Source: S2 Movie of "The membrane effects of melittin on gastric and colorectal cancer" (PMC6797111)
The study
The authors add melittin to cultured human gastric (AGS) and colorectal (COLO205, HCT-15) cancer cell lines and examine the cells at short times after addition, using light, confocal, atomic force and scanning electron microscopy and live/dead staining.

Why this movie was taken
It is the light-microscopy time course for COLO205, a semi-adherent human colorectal adenocarcinoma line. Cells were seeded overnight on poly-D-lysine coated glass coverslips and imaged in PBS on a Nikon Eclipse TS100 microscope. No dye or fluorescent marker is described for this imaging, so colours and brightness are optical and do not report a label. Single field of view. The matching figure uses 20 µg/mL melittin and compares images before addition with images up to 15 min after; the methods also mention 10 µg/mL, so the dose in this file is not certain. No clock or scale bar is visible in the supplied frames; frame interval, moment of addition and scale are not stated for the movie.

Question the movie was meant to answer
Does the appearance or position of COLO205 cells change over time when melittin is added, and if so how, when and in which cells?

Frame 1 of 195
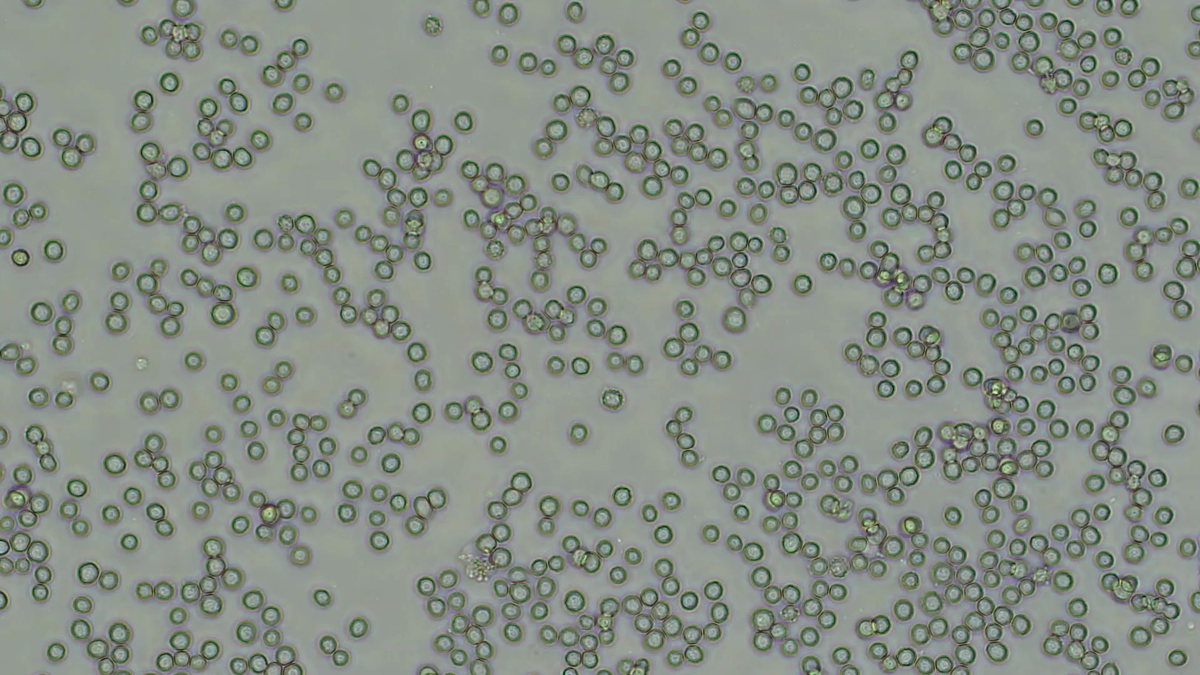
COLO205 cells are colorectal adenocarcinoma cells that grip their substrate only weakly, so even after a night on poly-D-lysine most remain spheres, held probably by charge attraction between the polylysine and their surface rather than by spread adhesions. Each cell keeps its shape and volume through an actin cortex beneath an intact plasma membrane, across which pumps and channels hold ion gradients that offset the osmotic pull of trapped proteins and metabolites. Melittin, a cationic amphipathic 26-residue peptide, is known from other work to bind lipid bilayers and open pores or disrupt them; ions and water would then cross freely, and swelling, blebbing, loss of contents or detachment could follow within minutes. The experiment asks which of these happens here, and in which cells.

For now most cells look intact: they are round, with smooth, sharply refracting edges that imply a cytoplasm optically denser than the PBS. They sit singly or in short chains and small clusters, flattened slightly where they touch, and vary in diameter, probably with cell-cycle stage. A minority are granular or ragged, some lying in clumps with debris, and were probably already dying. Without a marked addition time, this frame can serve only as a provisional baseline.

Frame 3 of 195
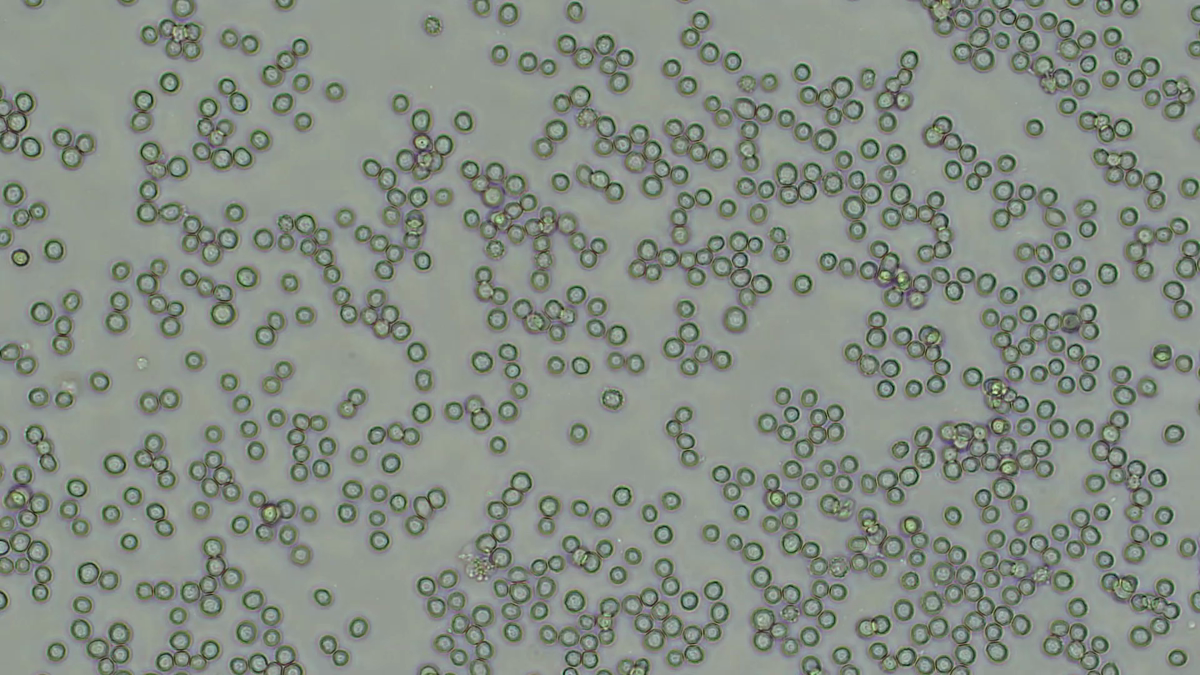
The COLO205 cells hold steady over this interval: the round cells keep their diameters, sharp refracting rims and contacts with neighbours, so nothing yet suggests that water or cytoplasmic contents are crossing their membranes in bulk. The cells also stay in place, including singles with no neighbours to brace them, which suggests that their weak attachment is holding and that no strong flow is passing over them.

The few knobbly or granular cells, such as the isolated one with a ragged margin, look the same as before. Their surface irregularities therefore predate any response seen in this movie and should not be counted as one later. Either melittin has not yet reached the cells, or it has bound without producing damage visible by light microscopy; with so short a step and no marked addition, the frames cannot separate these.

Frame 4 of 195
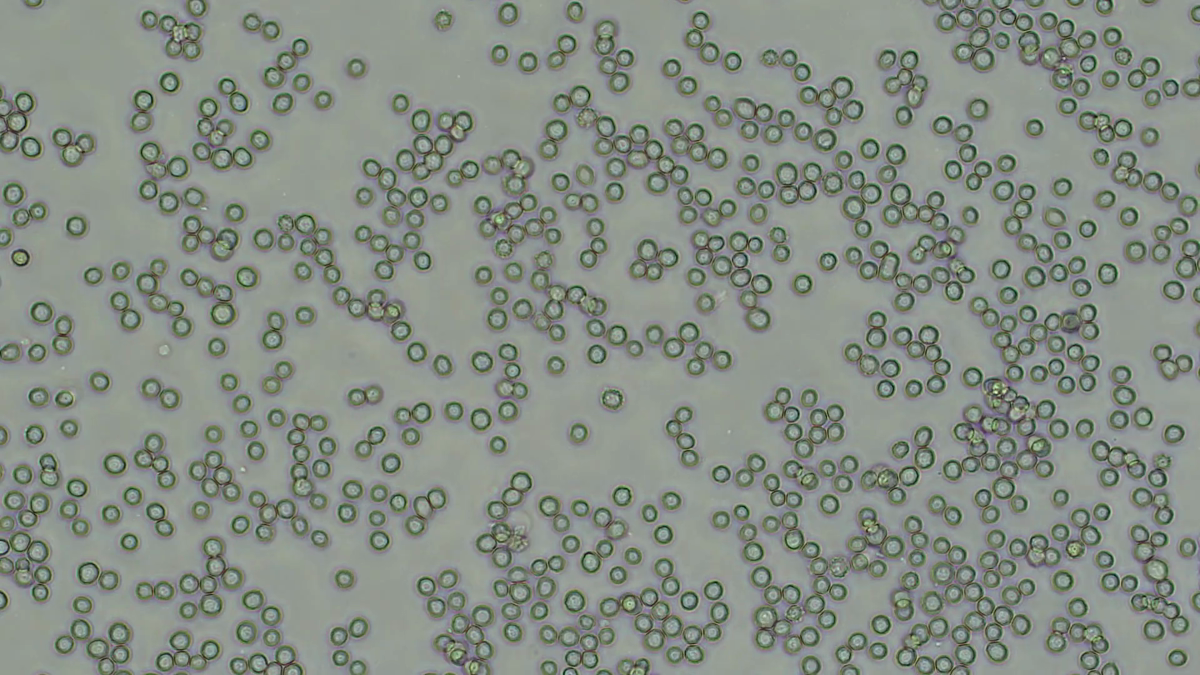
A subset of COLO205 cells is abruptly displaced while their neighbours hold, exposing how unequally these cells are anchored. Several singles shift one to two cell diameters in much the same direction, and some chains regroup. Stacked, strongly refracting cells in clumps redistribute, probably because they grip other cells rather than the polylysine. Many cells between them, including the isolated ragged one, keep their places, so the whole field has not simply shifted.

The shared direction and single step fit a push from fluid better than crawling, which would be gradual and independently directed. Adding the melittin solution could have caused it, but so could a nudge to the dish, perhaps across a gap in recording. The moved cells remain round with sharp rims, showing no widespread swelling or blebbing, so this is probably mechanical displacement of weakly held cells, not yet evidence of membrane damage. The attachment that seemed to hold earlier now proves insufficient for this subset.

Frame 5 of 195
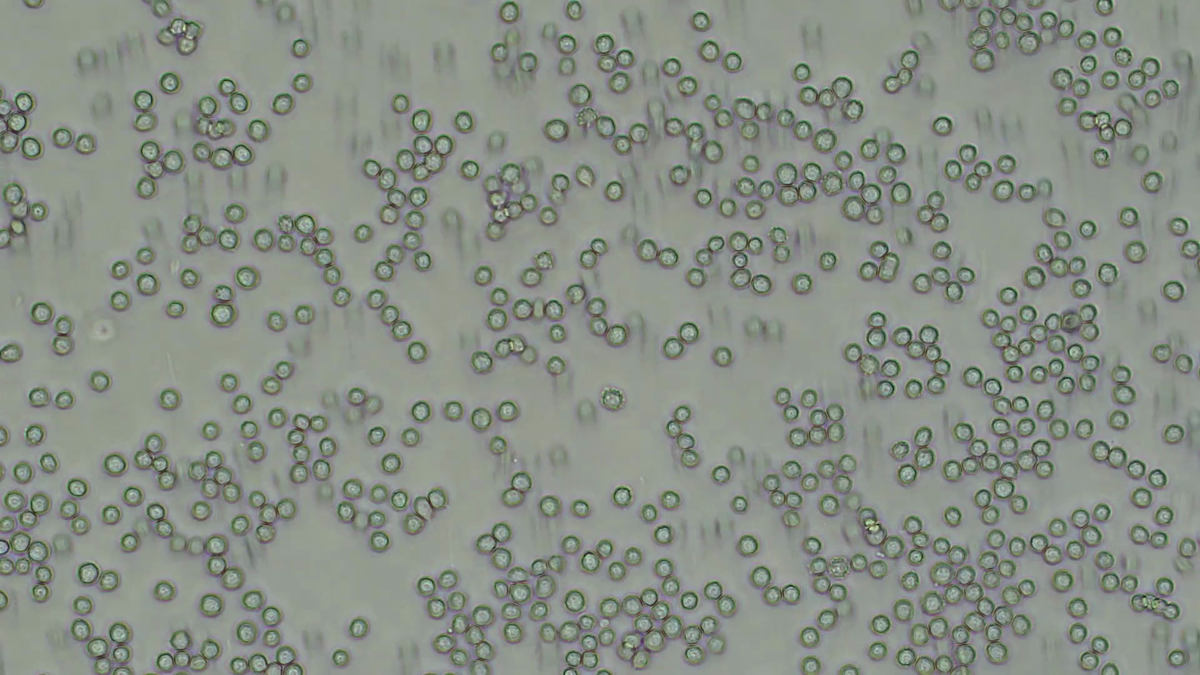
Fluid is now sweeping over the COLO205 layer and stripping off its most weakly held cells. Many become faint streaks along one shared axis, blurred because they travel far within a single exposure and ride above the focal plane. Cells cannot crawl at such speed, so this strengthens the case for flow, very likely liquid being added, though the frames cannot show whether it carries melittin.

Drag is sorting the cells by grip. Stacked, bright cells are largely cleared from the central clumps, and a compact group of four is reduced to two, so contact with neighbours did not save them. Most cells in the basal layer stay put, including the isolated ragged one, so an irregular surface does not by itself mean poor anchorage. One pale oval cell now tapers to a point, perhaps pulled by drag against a remaining attachment.

The cells left behind keep sharp rims and similar diameters, so their loss of neighbours reflects shear rather than visible lysis, and later counts must allow for it.

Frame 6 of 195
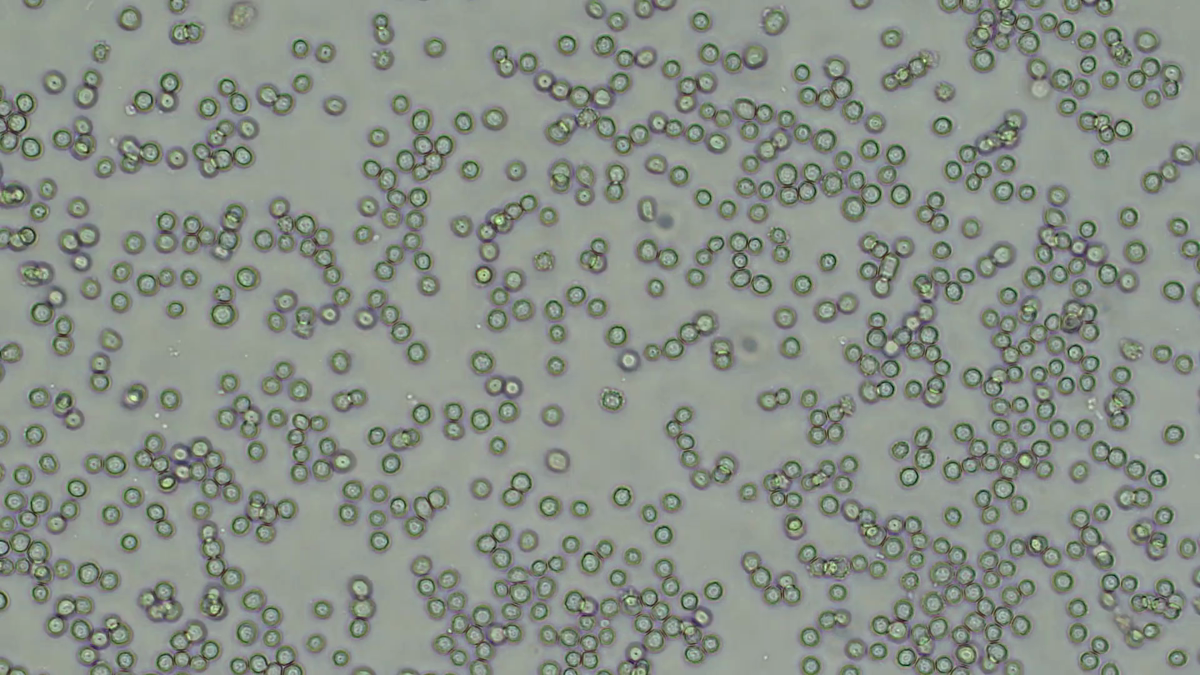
The flow has subsided and suspended COLO205 cells have come to rest among those that held on, so the streaks are gone and the field is more crowded. The anchored framework persists: the curved chains, many close pairs and the isolated ragged cell keep their places. Newcomers fill gaps or perch on basal cells, many with soft, dark margins and bright centres because these spheres sit above focus and act as small lenses; that look should not be read as swelling or lysis.

Cells slightly denser than saline probably take seconds or longer to sink, so the recording may have a gap here. Shear therefore redistributed cells as well as removing them, and counts must allow for arrivals, not only the losses I stressed earlier.

Basal cells keep their diameters and sharp rims. If the liquid carried melittin, exposure may have begun, but no widespread membrane failure shows. Newly visible ragged cells and particles could simply have been carried in.

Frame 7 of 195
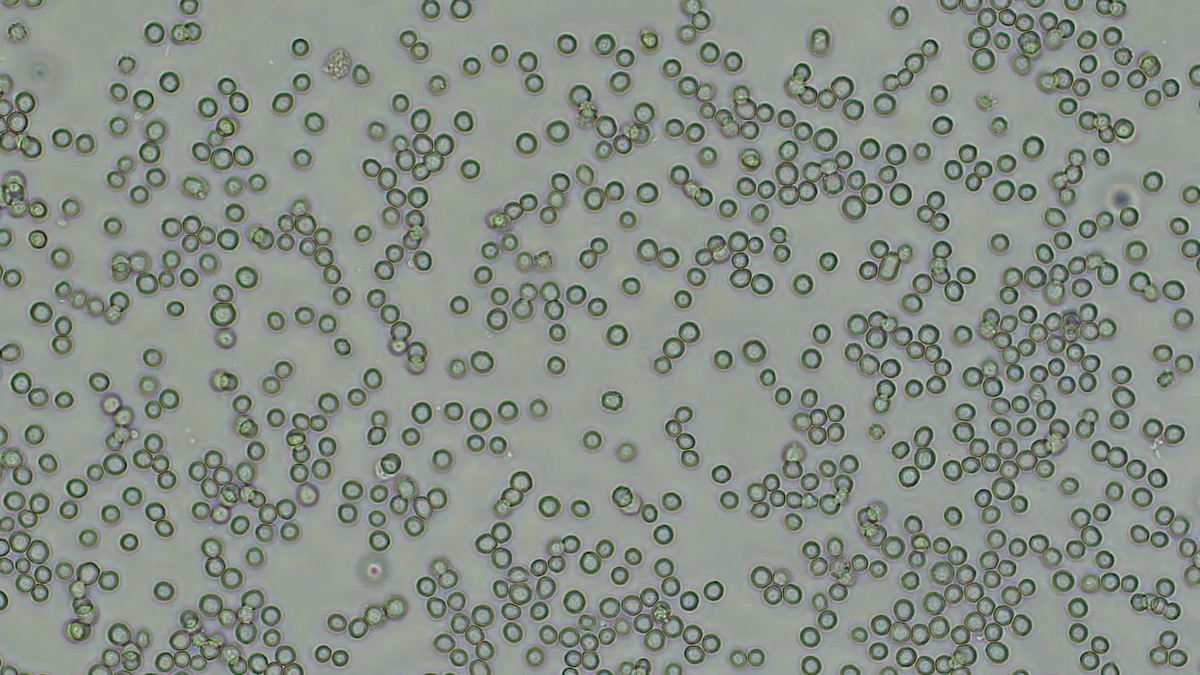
A second round of stirring or liquid addition has probably exchanged the loose COLO205 cells, because most soft-margined newcomers have gone and different cells occupy the gaps. The "come to rest" in my last note was therefore only a lull: those cells had settled without gripping the polylysine or their neighbours firmly enough to stay. The anchored population passes the same test again. The curved chains, several pairs and the isolated ragged cell keep their places, and one large cell stays put while losing the cell perched against it. Attachment made overnight thus outlasts contact made by recent settling.

Rims are darker and crisper, but in long-anchored cells too, so a focus change is the likelier cause than a shared change in cytoplasm. Anchored cells keep their diameters without obvious new blebs; if melittin is present, it has not yet caused visible swelling or loss of optical density. Granular clumps at new sites probably drifted in, and a few blurred cells still hang above the layer.

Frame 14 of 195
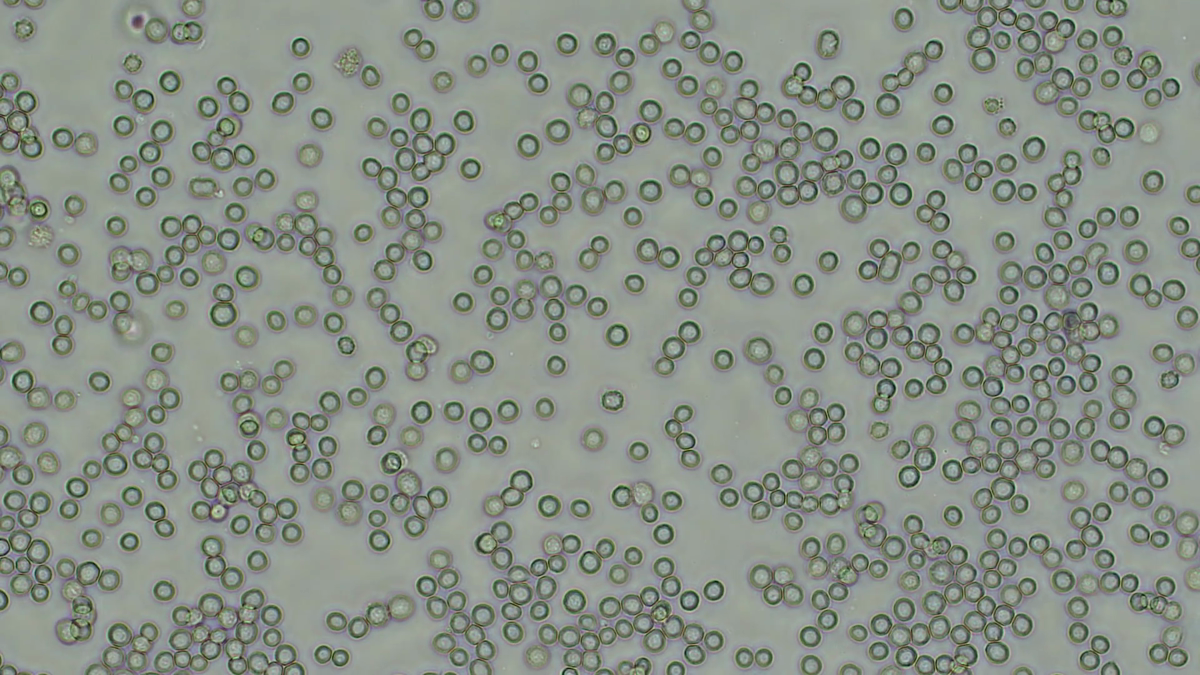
Scattered COLO205 cells are now losing their permeability barrier, the first change in this movie that looks like membrane damage rather than displacement. Cells that stayed in place turned from sharply rimmed spheres into pale, granular discs, many somewhat wider, while adjacent cells kept crisp rims; a focus change would not pick out single cells this way. Refractility probably falls because water enters and soluble cytoplasm leaks out, leaving organelles and nucleus visible as granules. Melittin pores would explain this, though the frames cannot identify the agent.

The response is asynchronous: individual cells pale within a few frames and stay pale, and most have not yet changed. Neighbours in one chain differ, so cell-to-cell differences in membrane or peptide dose probably matter. One compact, dark cell appears to roughen and then open into a loose granular mass, possibly a cell already dying.

Pale cells mostly remain attached, so losing the barrier does not immediately release them. Drift has nearly stopped, which makes following individuals reliable.

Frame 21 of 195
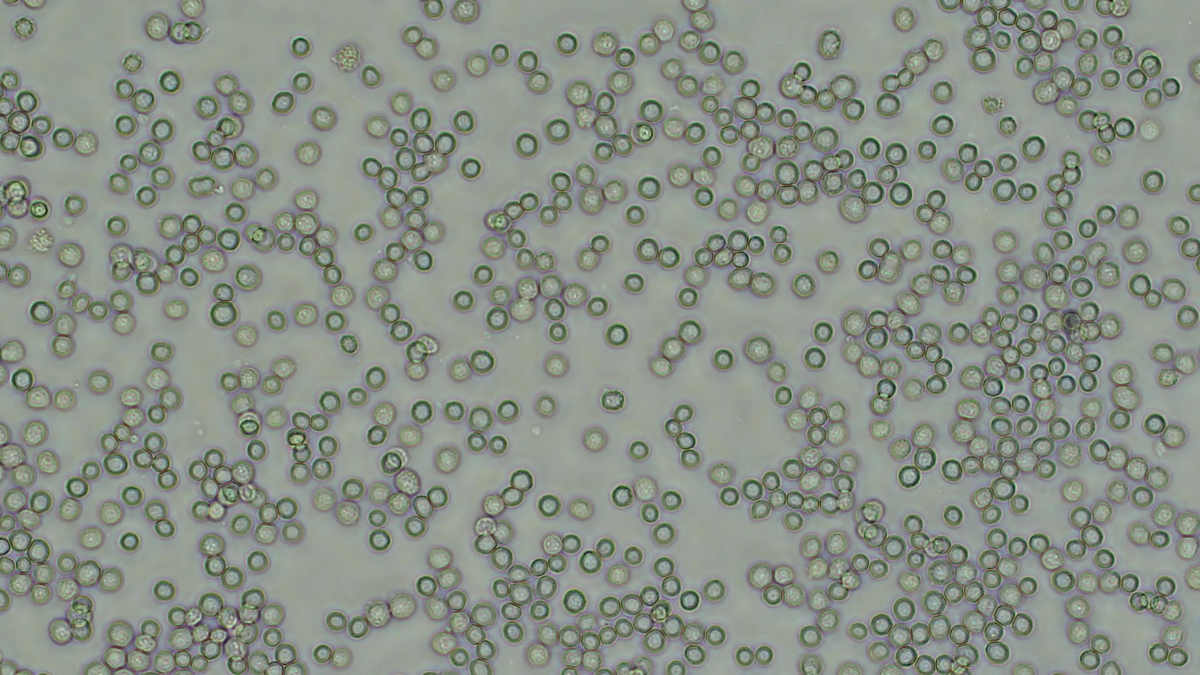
Barrier failure is spreading through the COLO205 population by recruiting more cells one at a time. Many cells that were dark-rimmed in the last note are now thin-rimmed or pale, granular and often slightly wider, though most still look refractile, and the pale cells show no sign of recovering. Beside the elongated doublet on the left, one round cell loses its dark rim over about three frames; its close neighbour stays dark until then and starts to fade only two or three frames later, while the doublet itself stays refractile.

Other cells are only part-way, with thinned rims that have been fading for most of the interval. Contents therefore probably leave at very different rates, as expected if cells carry different numbers or lifetimes of pores. Onset also varies, as if damage builds unseen to a threshold that repair can no longer offset.

The widening fits colloid-osmotic swelling, probably with ions and water entering before large proteins escape. Swelling then stops and the cells keep a round outline, so residual membrane and cortex probably still hold them together. New conversions are scattered, with no clear advancing front, and some large cells remain dark, so size alone does not set susceptibility. Melittin remains the likely cause, but no untreated field is shown. Most pale cells stay attached.

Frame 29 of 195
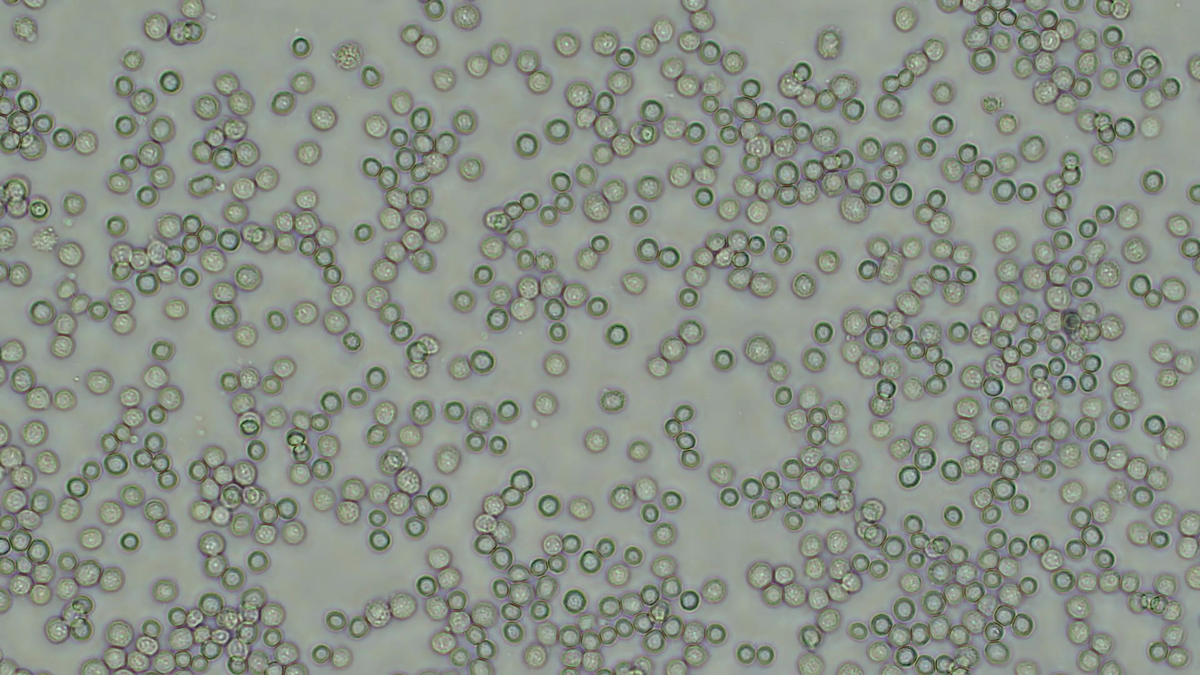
Roughly half of the COLO205 cells have now lost or are losing their permeability barrier, as failure keeps recruiting cells one by one. Among well-separated cells that were refractile at frame 14, about a quarter are fully pale, another quarter are part-way with thinned rims, and just under half keep full dark rims. Large singles in open areas and members of chains have both faded, so contact with neighbours does not reliably protect. Yet the close pair near the centre, and several nearby singles, stay dark-rimmed in what is presumably the same bath. They may have bound less peptide, begun with a tougher membrane, or be repairing it faster; the frames cannot choose between these.

The isolated, rough, dark-rimmed cell below centre has also faded to a granular disc, so a textured surface can precede loss of optical density, at least here.

Cells already pale neither recover nor visibly break up. Many widen as they pale, then hold their outline and place, which suggests leakage through a residual envelope rather than bursting. Because conversion itself adds width, wider pale cells need not have started larger.

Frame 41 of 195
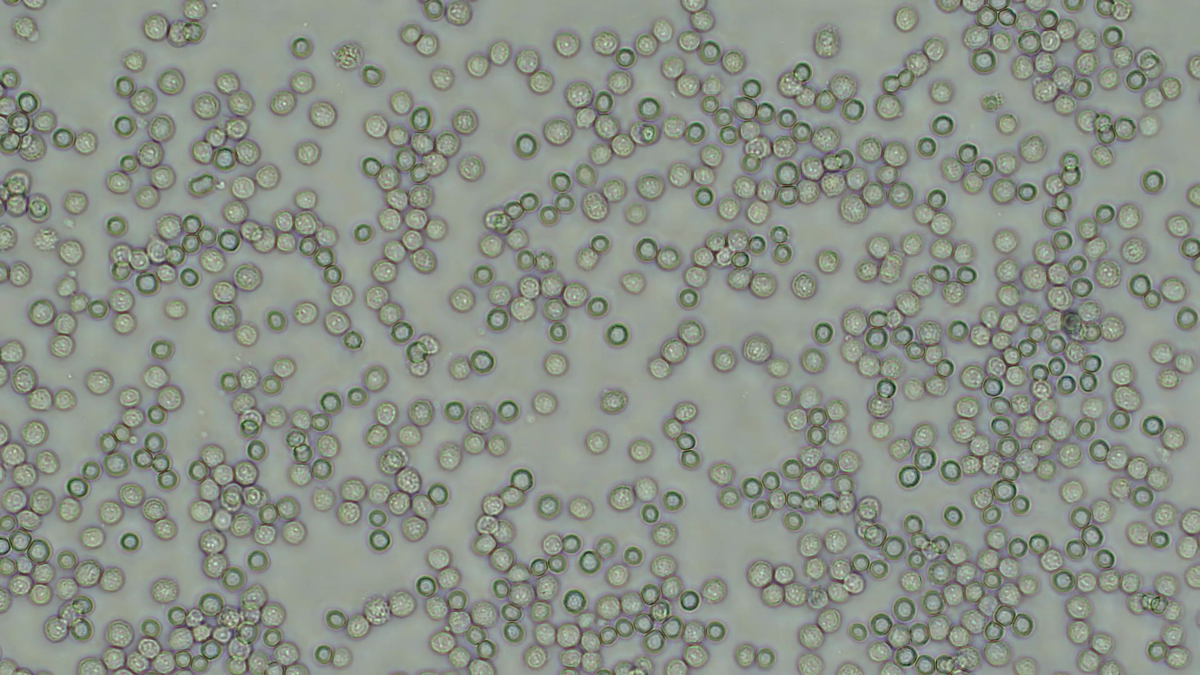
Barrier failure keeps recruiting COLO205 cells one by one, turning the refractile cells into a minority of about a third without any sudden wave. Two large touching cells just above and right of centre show the timing: the right one loses most of its dark rim from about frame 33, while its partner still holds a full rim at the end of the interval. Partners in the same local bath therefore fail separately, so a cell's own membrane properties, repair capacity or bound peptide probably set its delay. In the short chain of four below centre, the top cell pales first and the next one follows, while the lower two stay dark.

Neighbours can also fail together: two compact cells lying below a wide pale cell left of centre both lose their rims between about frames 33 and 37, yet the refractile cells flanking that wide cell hold. Compact size is therefore not clearly protective, and a large single near the centre is still dark.

Cells that paled earlier keep their outlines, granules and places, with no visible recovery or break-up. Cortex, organelles and residual membrane probably remain as a leaky, attached shell, and drift has not removed them.

